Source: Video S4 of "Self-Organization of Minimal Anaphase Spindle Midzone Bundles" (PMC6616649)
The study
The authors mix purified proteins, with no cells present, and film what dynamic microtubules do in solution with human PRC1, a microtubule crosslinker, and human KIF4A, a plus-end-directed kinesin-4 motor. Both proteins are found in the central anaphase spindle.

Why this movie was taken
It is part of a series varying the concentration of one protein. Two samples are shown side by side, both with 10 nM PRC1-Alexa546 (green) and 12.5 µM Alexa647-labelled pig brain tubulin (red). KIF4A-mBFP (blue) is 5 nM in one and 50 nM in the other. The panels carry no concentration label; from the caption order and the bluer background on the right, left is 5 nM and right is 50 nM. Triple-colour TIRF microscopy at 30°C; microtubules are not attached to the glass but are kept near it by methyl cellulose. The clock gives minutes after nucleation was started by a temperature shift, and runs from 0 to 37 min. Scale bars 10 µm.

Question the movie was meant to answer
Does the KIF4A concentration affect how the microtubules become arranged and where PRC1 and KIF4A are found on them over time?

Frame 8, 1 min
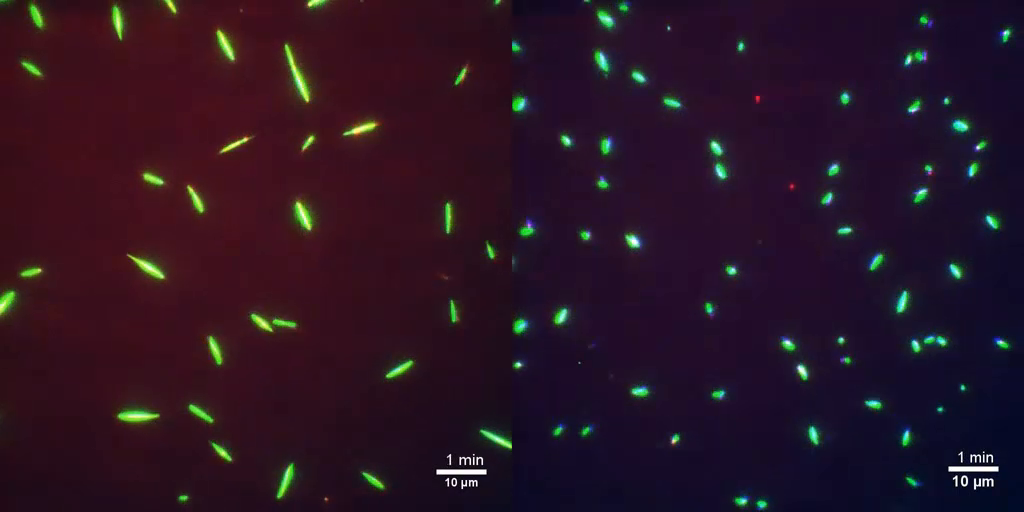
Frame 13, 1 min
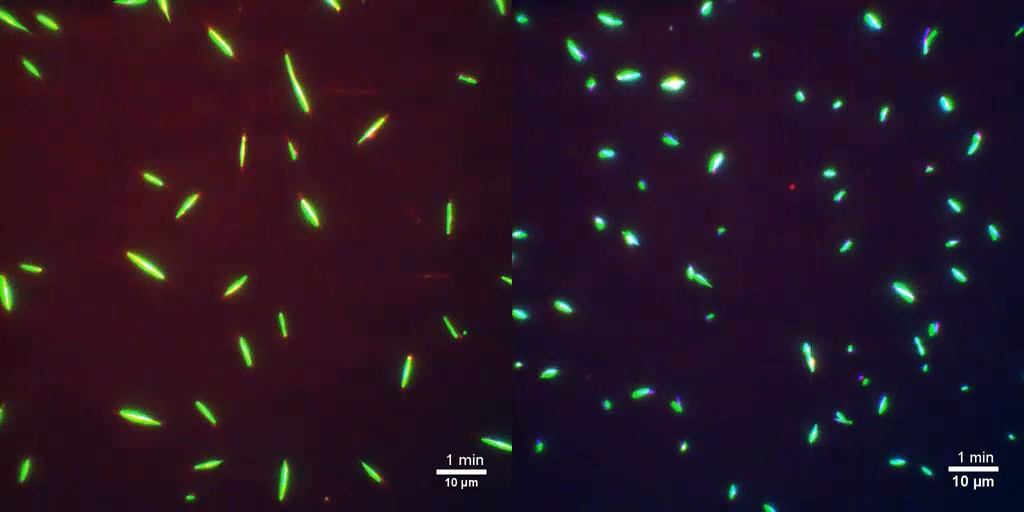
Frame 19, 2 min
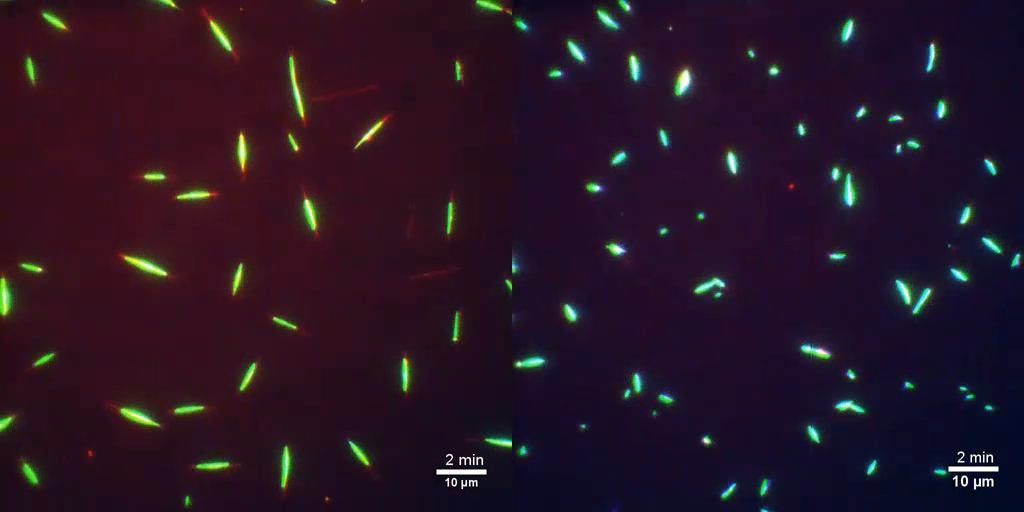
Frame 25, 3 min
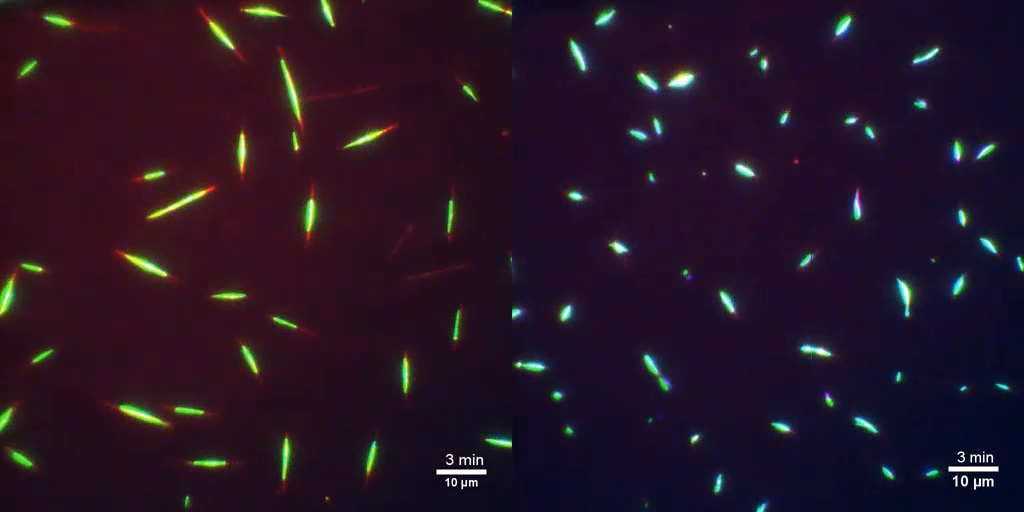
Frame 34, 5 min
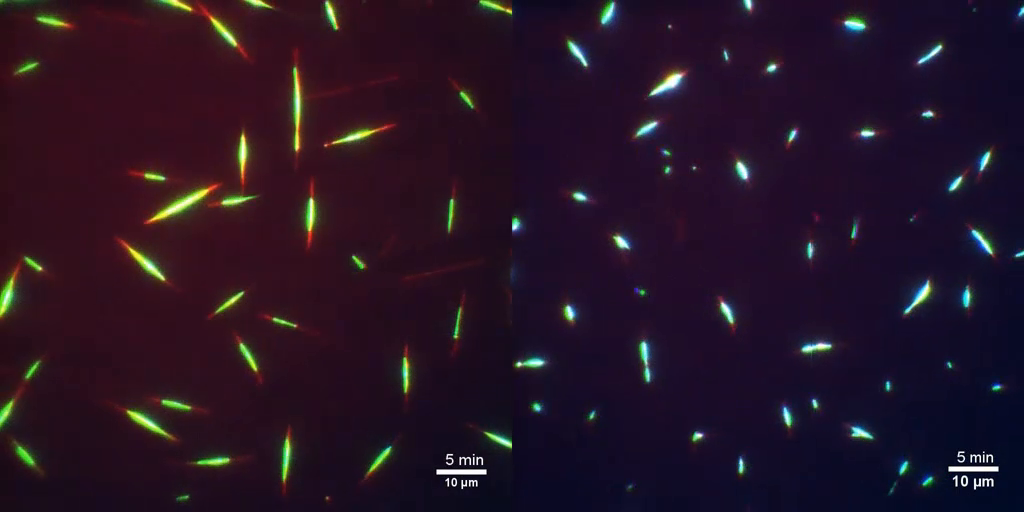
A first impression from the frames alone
KIF4A focuses into a narrow patch while PRC1 stays spread over a much longer core. Seen: a KIF4A patch of about 1.5 µm sits mid-core inside about 6–7 µm of PRC1 signal by 8 min and persists, whereas at 50 nM the two proteins share one compact core. Established: KIF4A is recruited largely through PRC1, so one might expect their profiles to match. Inference: motor localisation and crosslinker compaction may have different KIF4A thresholds, or the patch marks the small zone where plus ends happen to lie. Saturated PRC1 display could hide a matching PRC1 peak.

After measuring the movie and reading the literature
Scarce motor occupies only part of crosslinked overlap
In one sample where the motor KIF4A is scarce, it sits in a patch shorter than the PRC1-coated core in most microtubule bundles measured (16 of 18 at 8 min), whereas in the neighbouring sample with ten times more motor this was seen in none of 9.

The test that would settle this, unclipped profiles of both proteins, cannot be run on the published videos: PRC1 is near clipping in 75 of 81 measurements at 5 nM KIF4A. What follows rests on indirect readings of one recording per condition.

PRC1 crosslinks microtubules and recruits the motor KIF4A, so one might expect both to cover the same length. The first reader saw a 1.5 µm motor patch inside 6-7 µm of PRC1 at 5 nM KIF4A. In the bundle it named this is wrong: the motor covers 4.5-4.9 µm and PRC1, read in the unsaturated glow beside the bundle, about 5 µm.

Across the sample the effect is there. PRC1 outreaches KIF4A in 8 of 16 bundles at the start, 16 of 18 at 8 min and 10 of 10 at 28 min; with 50 nM KIF4A it does so in none of 9 to 15 bundles at each time from frame 25. Of 13 long-tracked bundles at 5 nM, 12 show it; the exception is the named one. The patch narrows in 5 of 7 bundles followed from early to late, so narrowing is common, not universal. Flanks are motor-poor, not empty. A compression proxy did not create a false patch, and a KIF4A-free movie shows only faint leak.

The other movies agree in part. Lengths match where motor exceeds PRC1 (5/50, 20/50). At 50/50, which would tell ratio from motor concentration, two measures show longer PRC1 and two do not. So a link to the PRC1/KIF4A ratio is plausible but unproved. My preferred cause, a limited supply of motors gathering toward plus ends, is inference; nothing here marks plus ends.

The paper partly contains it. Fig. 4C shows PRC1 extending past the white core at 5 nM and the Discussion says KIF4A density may be uneven, but overlap is defined by PRC1 alone and KIF4A length is never plotted. Its one example profile, concentration not stated, has KIF4A at least as wide as PRC1. Fig. 5 was read only as text. Earlier work on microtubule pairs found KIF4A about 2.5-fold denser in plus-end tags, with PRC1 patterned alike. What remains new is PRC1 failing to follow a scarce motor.

The authors' overlap lengths (about 2.1 µm at 10/5) are much shorter than these display lengths, so the two-fold size is probably an overestimate. Their raw 10/5, 10/10 and 10/50 images would decide.

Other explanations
1. Clipped PRC1 hides a matching peak. For: 75 of 81 measurements reach near-clipping, the authors' overlaps are shorter, and it explains the named bundle and on-axis dim bundle x454. Against as the whole story: unsaturated flanks still exceed KIF4A in 16/18 bundles at frame 57 and 10/10 at frame 188, and simulated flanks keep near true length with green driven to 800 on a 255 scale. I did not simulate a sharp PRC1 peak on a broad shoulder, so a mixed profile is not excluded. About 0.2. 
2. Video colour compression narrows blue. The proxy shows widening, not narrowing; fine lines in dim bundles remain suspect. About 0.05. 
3. Bleed-through. No comparable blue in the KIF4A-free movie. <0.05. 
4. Patch tracks bundle thickness. Tubulin falls about 15% over 2 µm, blue about 60%, but tubulin is near clipping. About 0.1. 
5. PRC1 flanks lie on parallel or unsorted microtubules; compatible with the best explanation and not separable here. 
6. A KIF4A concentration threshold independent of PRC1: not excluded, because 50/50 is unsettled.

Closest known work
Nearest: PMC6616649 (source, opened): same sample; suggests KIF4A may be uneven along bundles, does not compare its length with PRC1. 
PMC6200392 (Wijeratne & Subramanian 2018, passages opened): Kif4A-GFP about 2.5-fold enriched in plus-end tags over the untagged PRC1-crosslinked overlap. Same: motor concentrated in part of a PRC1 overlap. Differs: stabilised surface-held pairs, motor in excess (0.2-0.5 nM PRC1, 6 nM Kif4A), and GFP-PRC1 patterned like Kif4A. 
PMC8098747 (passages opened): KIF4A and EG5 in cells; no length comparison in those passages. 
PMC8500333 (not opened). Bieling 2010 and Subramanian 2013 not found or opened. 
Left as new: only that, with motor scarce and microtubules free, PRC1 does not follow the motor's distribution.

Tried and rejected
On-axis half-height PRC1 length alone: rejected, clipped. Unclipped bundles only: too few (6 of 81) and blue too weak. Blue flank at 5 nM: too noisy per bundle. Two-stripe KIF4A in dim bundles as plus-end evidence: rejected, the same stripes appear in all three decoded channels. A ratio law across movies: withdrawn as a finding because 50/50 gives conflicting readings. Uniform narrowing over time: withdrawn, only 5 of 7 tracked bundles. First unclipped run returned nothing and was rerun smaller. Literature searches found no paper comparing the two lengths across the concentration ratio.

